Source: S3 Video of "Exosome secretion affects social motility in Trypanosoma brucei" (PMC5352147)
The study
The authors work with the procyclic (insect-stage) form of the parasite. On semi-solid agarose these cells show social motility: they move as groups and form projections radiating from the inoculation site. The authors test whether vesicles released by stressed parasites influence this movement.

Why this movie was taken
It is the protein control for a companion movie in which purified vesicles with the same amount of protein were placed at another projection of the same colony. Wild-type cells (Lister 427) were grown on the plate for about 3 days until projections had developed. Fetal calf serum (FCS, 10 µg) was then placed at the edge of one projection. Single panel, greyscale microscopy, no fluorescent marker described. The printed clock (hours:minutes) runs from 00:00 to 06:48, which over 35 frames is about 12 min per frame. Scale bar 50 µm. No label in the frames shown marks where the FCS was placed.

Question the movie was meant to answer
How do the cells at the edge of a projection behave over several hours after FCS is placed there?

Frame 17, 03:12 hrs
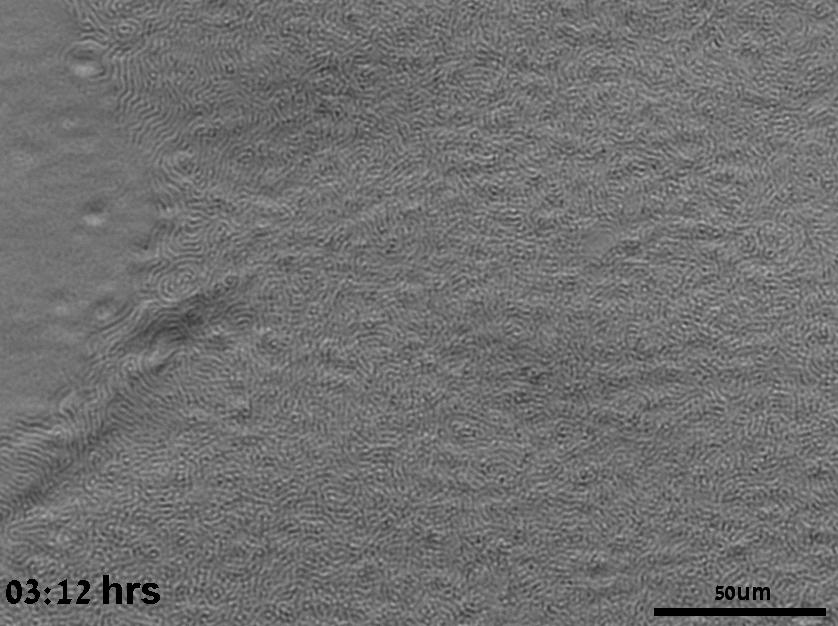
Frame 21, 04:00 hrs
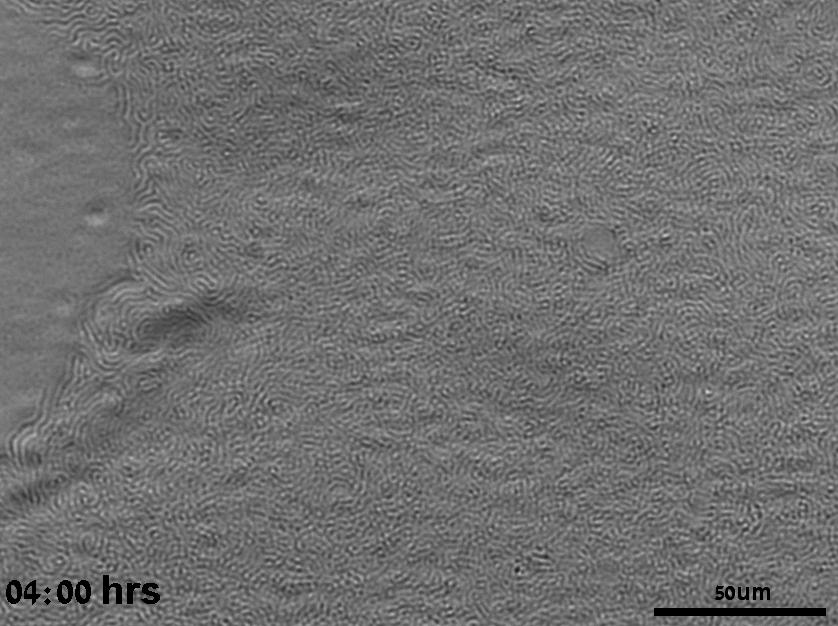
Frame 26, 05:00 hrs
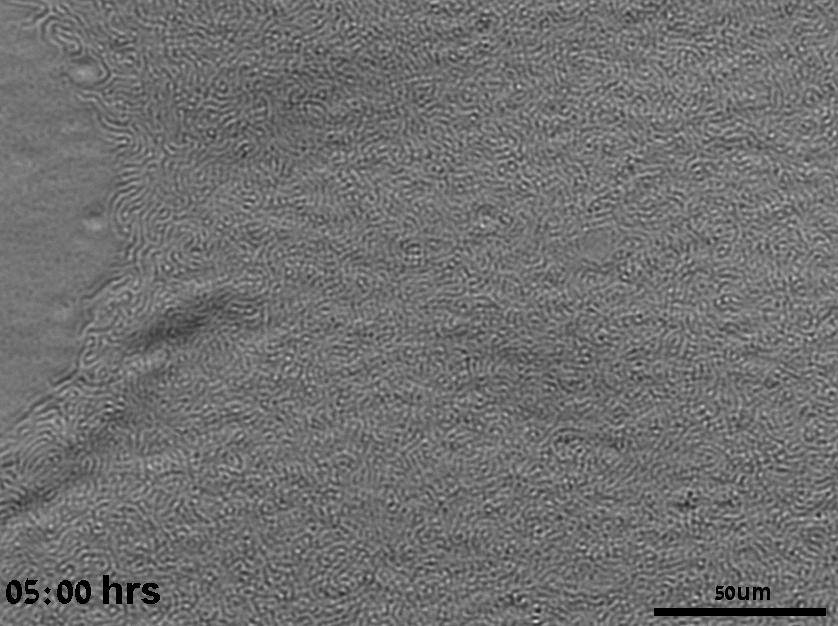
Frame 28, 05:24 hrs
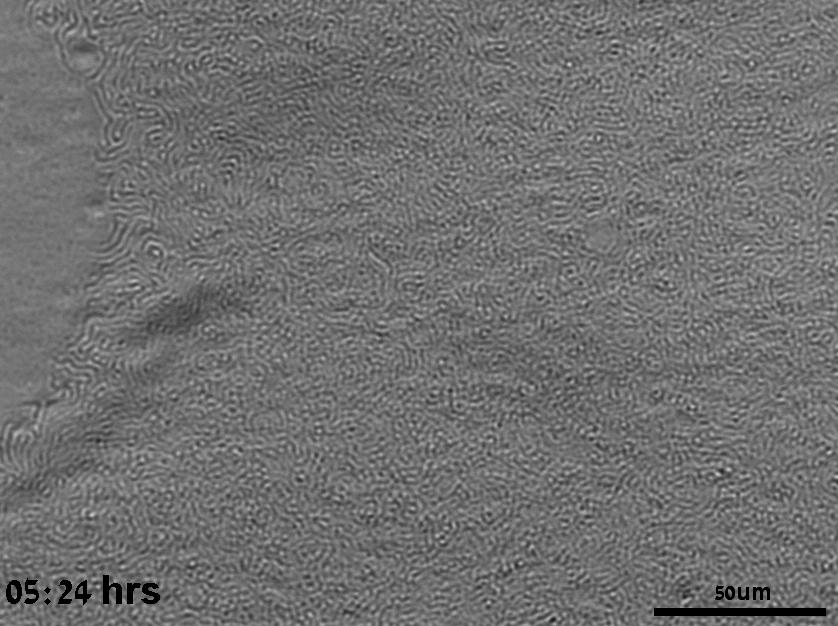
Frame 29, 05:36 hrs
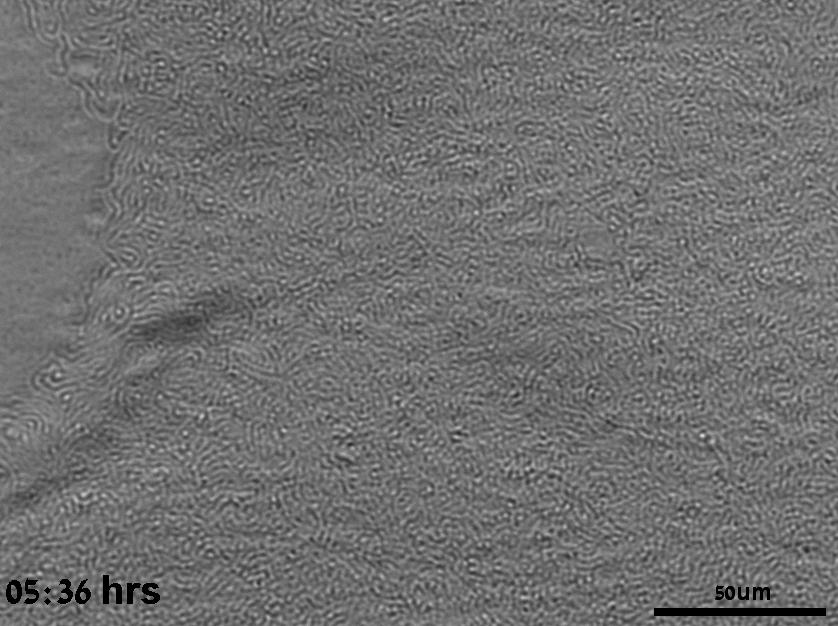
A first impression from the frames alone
Whorls keep forming, breaking and re-forming in the strip ahead of the surface relief. Seen: curls or closed whorls of files appear in this strip at 03:12, 03:36, 04:24–04:36, 05:36 and 06:36, separated by frames with straight fringes or arches. Comparably clear whorls are not resolved in the interior. Established: crowded elongated self-propelled bodies can form vortices and orientational defects. Inference: the rim on one side and the relief on the other may form a channel that favours circulation, and a whorl's formation or collapse may be linked to the local push, as when the corner lay back with a whorl at 06:36 and was out with a fringe at 06:48. The 05:36 whorl accompanied a gain, so any link is not simple.

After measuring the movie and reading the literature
Parasite whorls line the colony edge generally
In two movies of one plate experiment, crowded trypanosomes at the colony edge show whorl-shaped patterns at many places along the edge, not only in the strip beside a surface dent, and whether the cells actually circle was not tested.

Two tests that the proposal needs could not be made: at 12 minutes per frame neither rotation nor lifetime can be seen, and rim and interior were not compared at matched image clarity. 'Whorl' here means a pattern of orientation only.

At the edge of a projection, trypanosomes lie side by side in files that in places curl into whorls. The first reader saw these in the strip between the rim and a dark surface relief and proposed a channel that favours circulation. The curls are there, at frames 17, 19, 22-24, 29 and 34. A detector for concentric orientation scores most of them above fringe frames 18 and 28, but not frame 34 above frame 35.

They are not confined to the strip. Whorls line the rim in frames 1-4, facing open agarose, and 7 of the 24 strongest detections come from those frames. In frames 17-35 the strip holds 11 and the remaining rim 15, at equal density (0.54 and 0.51 per 10^4 px, p = 1.0). Against this, masking bumps leaves 7 and 4 (0.38 and 0.16, p = 0.22), so a modest strip excess is not excluded. S4, another projection of the same colony with no comparable relief band, gives 79 rim detections.

Rim density exceeds interior density about ninefold in S3 and fivefold in S4, but coherence falls inward and late interior hits barely exceed the radial control (17 against 11), so the size of this contrast is uncertain. Rim hits also drop in frames 10-15, when image contrast is lowest.

Whorl score does not significantly follow or precede rim gain (rho 0.23 and -0.35), with a noisy area measure. Orientation shows no memory between frames, but that test has no positive control. Re-formation is therefore not shown; the frames are snapshots.

Bumps complicate the picture. Fifteen of 51 rim detections in S3 sit at five bumps visible on bare agarose, including the corner whorl of frames 22-25. After subtracting the bump image, three of six bumps remain clearly above matched rim sites and three do not clearly. Shading may contribute.

The passages read in the source paper, and Fig 12, report that cells covered the FCS area and say nothing of whorls. Fig 11 and the supplements were not opened. The nearest paper opened describes lateral alignment at the edge of dense trypanosome layers (PMC7987620); edge alignment with defects is known in bacteria (PMC6180060). I judge this a trypanosome case of a known kind of edge ordering, with its mechanism untested and the channel explanation unsupported.

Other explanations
1) Channel between rim and relief favours circulation (first reader): needs an excess in the strip. Overall none (0.54 against 0.51, p = 1.0), but bump-masked 0.38 against 0.16, p = 0.22, so a modest excess remains possible: about 12%. As a necessary condition for whorls it is refuted by frames 1-4 and S4. Circulation itself untested.
2) Whorls held by small pre-existing bumps: fits the corner whorl of frames 22-25 and rings at (80,64) and (229,110). Against: three of six bumps are near or little above chance, and it does not explain frames 1-4, the whorl at (71,405) in frame 19, or S4. As contributor 40%; sole cause <5%.
3) Optical rings from bump shading or defocus: bare large bumps score about 0.16; contrast falls from 19 to 12 and recovers, and rim hits fall in the same frames (3 in frames 10-15). Multi-file whorls away from bumps are not explained. About 10% for most of the signal, about 40% for the bump rings.
4) Whorl state controls local push: no significant correlation in 18-19 steps, rho -0.35 with the next gain; noisy area measure. About 8%.
5) Random texture: radial control 2 against 20 and 2 against 11 at the rim, 12 against 79 in S4; weaker at threshold 0.28. About 4%.

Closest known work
Nearest, opened by passages: PMC7987620, Krüger 2021. Same: procyclic T. brucei in a dense layer on agarose, varying lateral alignment at a projection tip, SEM of a dense-layer edge with considerable lateral alignment. Differs: whorls and their position not in the passages read. What is left as new: the occurrence of whorl-shaped orientation patterns along the trypanosome rim in two projections, and a tentative tie to gel bumps.
PMC2813273 (opened by passages): periphery cells move out and back, edge undulates; no whorls in passages read.
PMC5570225 (opened by passages): swarms in the tsetse fly switch between synchronised and chaotic motion within seconds; different setting.
PMC13489481 (opened by passages): colony model with point agents.
PMC6180060 (opened by passages): E. coli, tangential boundary alignment, +1/2 defects driven to the periphery; growth-driven.
PMC11135144 (opened by passages): swarming B. subtilis, half-integer defects and vortices.
PMC6203773 (abstract only in search): bacterial vortices organised by micropillars.

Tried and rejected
Link of whorl score or count to rim gain: null, noisy. First zone split at y = 320 cut off the corner whorl at y about 310; redone at y = 285. Hits at (84,65) and (232,115) proved to be on bare-agarose bumps; counts repeated with bumps masked and bump image subtracted. Before subtraction, ten sites averaged percentile 0.64, and positions on the relief itself were at chance (0.42-0.56). Larger ring 6-28 px: fewer hits, mostly the same direction. Texture memory as a sign of re-forming in place: null without positive control. S5 and S9 as replicates: too coarse. Binomial p-values treat hits as independent, which repeated hits at one bump are not.

